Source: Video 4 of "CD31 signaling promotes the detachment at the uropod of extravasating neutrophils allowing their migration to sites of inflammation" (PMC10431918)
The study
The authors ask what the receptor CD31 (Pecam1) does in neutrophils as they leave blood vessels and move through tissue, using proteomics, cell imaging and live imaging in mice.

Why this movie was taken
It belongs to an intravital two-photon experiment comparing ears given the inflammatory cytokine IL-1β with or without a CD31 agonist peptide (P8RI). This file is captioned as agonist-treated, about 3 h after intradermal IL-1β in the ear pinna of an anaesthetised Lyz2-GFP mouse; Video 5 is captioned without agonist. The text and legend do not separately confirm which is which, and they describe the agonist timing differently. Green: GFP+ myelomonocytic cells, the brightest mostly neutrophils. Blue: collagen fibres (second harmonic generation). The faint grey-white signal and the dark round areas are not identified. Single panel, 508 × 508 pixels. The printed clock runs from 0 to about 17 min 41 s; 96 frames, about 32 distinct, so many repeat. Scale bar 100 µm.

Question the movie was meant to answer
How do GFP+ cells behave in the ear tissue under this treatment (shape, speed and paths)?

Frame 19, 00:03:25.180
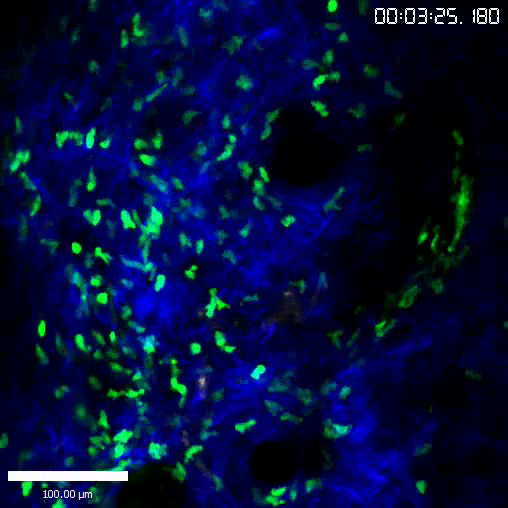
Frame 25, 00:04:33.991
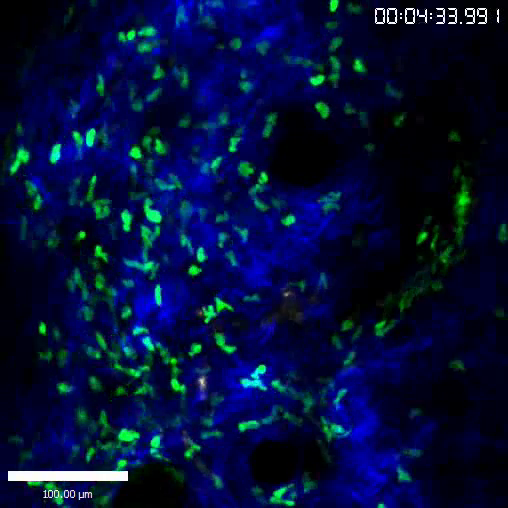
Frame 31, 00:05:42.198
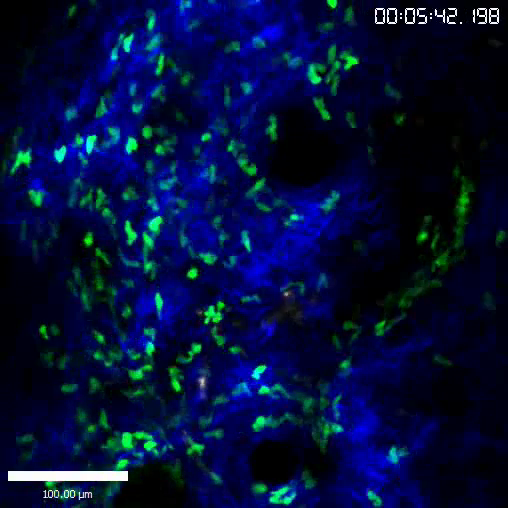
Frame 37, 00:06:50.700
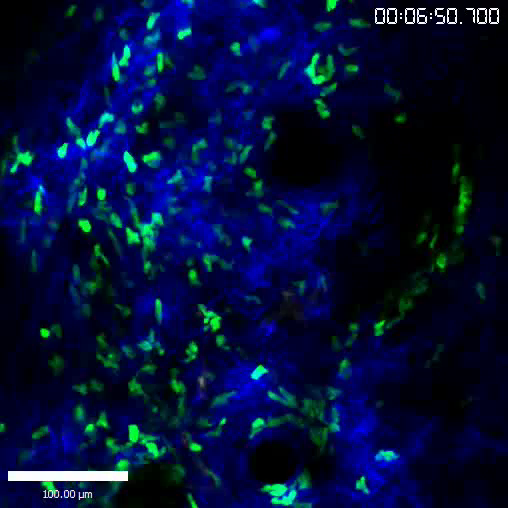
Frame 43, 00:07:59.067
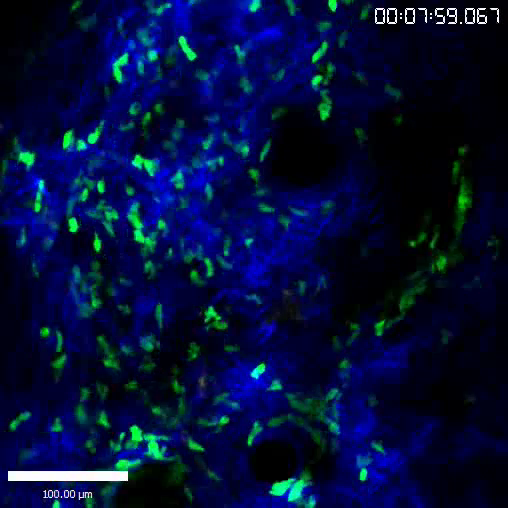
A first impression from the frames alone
One rod-shaped GFP+ cell glides slowly along a single straight line for about 8 minutes. Seen: a cell that is compact until about 2:51 elongates by 3:25. It then keeps a thin rod shape with constant orientation and creeps in one direction until about 12:33, where it rounds up beside other cells at the far edge of the hub. My estimate from the contact sheets is about 30 µm in about 8 min (roughly 4 µm/min), with almost no sideways deviation. The star cell nearby stays put, so tissue drift does not explain it. In the earlier notes this looked like short steps or a cell that 'hardly moves', because each interval was judged alone. Established: amoeboid cells squeezed into narrow channels can become unidirectional. Inference: the cell may have entered a matrix channel or a capillary-sized tube through the collagen, which would give it slow but very persistent travel unlike the reversing cells around it. It also suggests that short-interval speed underestimates directional behaviour in some cells.

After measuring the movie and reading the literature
Immune cell slides straight through collagen as rod
In an inflamed mouse ear, one fluorescent immune cell stretched into a thin rod and slid about 36 µm almost straight across a collagen patch that no other cell was seen to enter, which fits movement in a narrow gap or tiny vessel, though the movie cannot say which.

The deciding test, a vessel label or the raw z-stack, is not available, so what follows is one real event with an undecided setting.

Inflamed ear skin is crowded with GFP+ cells that mostly jostle, turn and pause. One cell sits compactly at the edge of a bright collagen patch, stretches into a rod about 5 µm wide by 3:59 and slides across. In frames 19-49 it covers 35.7 µm in 5.7 min with no backward step in 10 intervals and 0.55 µm sideways scatter; it then nearly stalls for 3.4 min and turns through a right angle at about 13:07-13:42. Collagen shifts by at most half a micrometre, so drift is not the cause. The first reader's mean speed was right, but the cell is not slow for this field and does not round up at 12:33. It exceeds the 90th percentile of 157 automatic tracks for distance, straightness and elongation, though several tracks went further and others were nearly as straight.

Was it in a channel? In the upper half of the path a dark line in the collagen is present in 7 of 7 time points up to its arrival and 12 of 12 after it has left that stretch. In the lower half the dark line bends away and the cell goes straight on. No other GFP+ cell was detected in the patch (0.05% occupancy), but this is not general: brightness of collagen and cell occupancy correlate weakly positively, and equally bright areas elsewhere hold cells 16% of the time.

Video 5 contains three similar rods. Two follow one line to within 0.25 µm, one with a small backward step, which looks like a fixed tube; the third is curved and pauses. That shared line has no clear collagen dip. Since Video 5 is captioned untreated, the rods are not tied to the agonist.

The nearest published result is neutrophils 'elongated like sausages' crawling in skin capillaries around S. aureus (PMC4192594). Straight interstitial neutrophil paths at about 7.5 µm/min are also published (PMC2645696). Channel-induced one-way motion is known in amoebae, but was absent in that study's 5 µm channels (PMC4262208). The source paper pools speed, length and tracks (Figure 4); its supplement shows other tests, and I found no mention of this event.

Seen: one cell, rod shape, straight glide, partial match to a collagen dip. Inferred: a narrow pre-existing space (about 75%), capillary and collagen gap about equal. Untested: that confinement causes the straight travel. This is a modest new case of a known kind.

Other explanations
1. Crawling inside a capillary (about 38%). For: constant 4-5 µm width, straight path not following the SHG minimum in its lower half, same-line rods with a backward step in Video 5, published 'sausage' neutrophils in skin capillaries (PMC4192594). Against: no vessel label; 0 followers on the line in this movie; compact start and right-angle exit also fit tissue.
2. Gap between collagen bundles (about 37%). For: SHG dip before and after passage in the upper half. Against: lower half off the dip; no clear dip for the Video 5 rods; collagen does not exclude cells elsewhere.
3. Ordinary straight interstitial migration, over, under or through the patch in projection (about 21%). For: straight tracks are common (3.7% of windows here and 17% in Video 5 exceed 0.85); neutrophils are found in equally bright collagen elsewhere; depth handling of the movie is not stated. Against: fixed narrow shape, coincidence with the dip.
4. Focus slide along an oblique cell, or a relay of cells (about 4%). For: dimming in frames 37-46. Against: a compact cell existed beforehand; motion is one-way while brightness falls and recovers; one object at every time point.
5. Drift: excluded.

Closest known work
Nearest, opened: PMC4192594 (passages). In mouse skin around S. aureus beads, neutrophils 'elongated like sausages' crawled to and fro linearly inside PECAM-1-stained capillaries under 10 µm. Same: shape, linear path, skin. Differs: infection, vessel labelled, back-and-forth; not noted with sterile beads. Left as new: at most, one rod (plus three in Video 5) in sterile IL-1β-inflamed ear, in an unidentified space.
PMC2645696 (opened, a check, passages): two-photon neutrophils beside SHG collagen; paths 'remarkably straight', meandering index >0.76, about 7.5 µm/min. Same: speed and straightness. Differs: no rod or gap in the passages read.
PMC4262208 (opened, a check, passages): about a quarter of Dictyostelium cells in 10 µm channels become persistent walkers; not seen in 5 or 20 µm channels, which speaks against a direct analogy with a 5 µm rod.
PMC9110550 (opened, a check, passages): cancer cells in engineered collagen tracks; cites 2-30 µm tissue tracks in vivo.
PMC12307229 (abstract only): leukocytes follow the path of least resistance among pores.

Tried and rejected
Drift. Relay of cells or focus slide. A follower on the same line in this movie: none. A collagen gap along the whole path: only the upper half. Collagen density as a general barrier to cells: rejected, r = +0.23 and 16% median occupancy in other bright boxes. An SHG dip on the Video 5 shared line: not clear. Widening of the gap by the cell: not claimed, blue brightness changes throughout. Agonist effect: not supported, since similar rods occur in the movie captioned untreated. Aside: automatic tracks are straighter in Video 5 than here, opposite in direction to Fig 4H; one tracker, one movie each, not pursued.

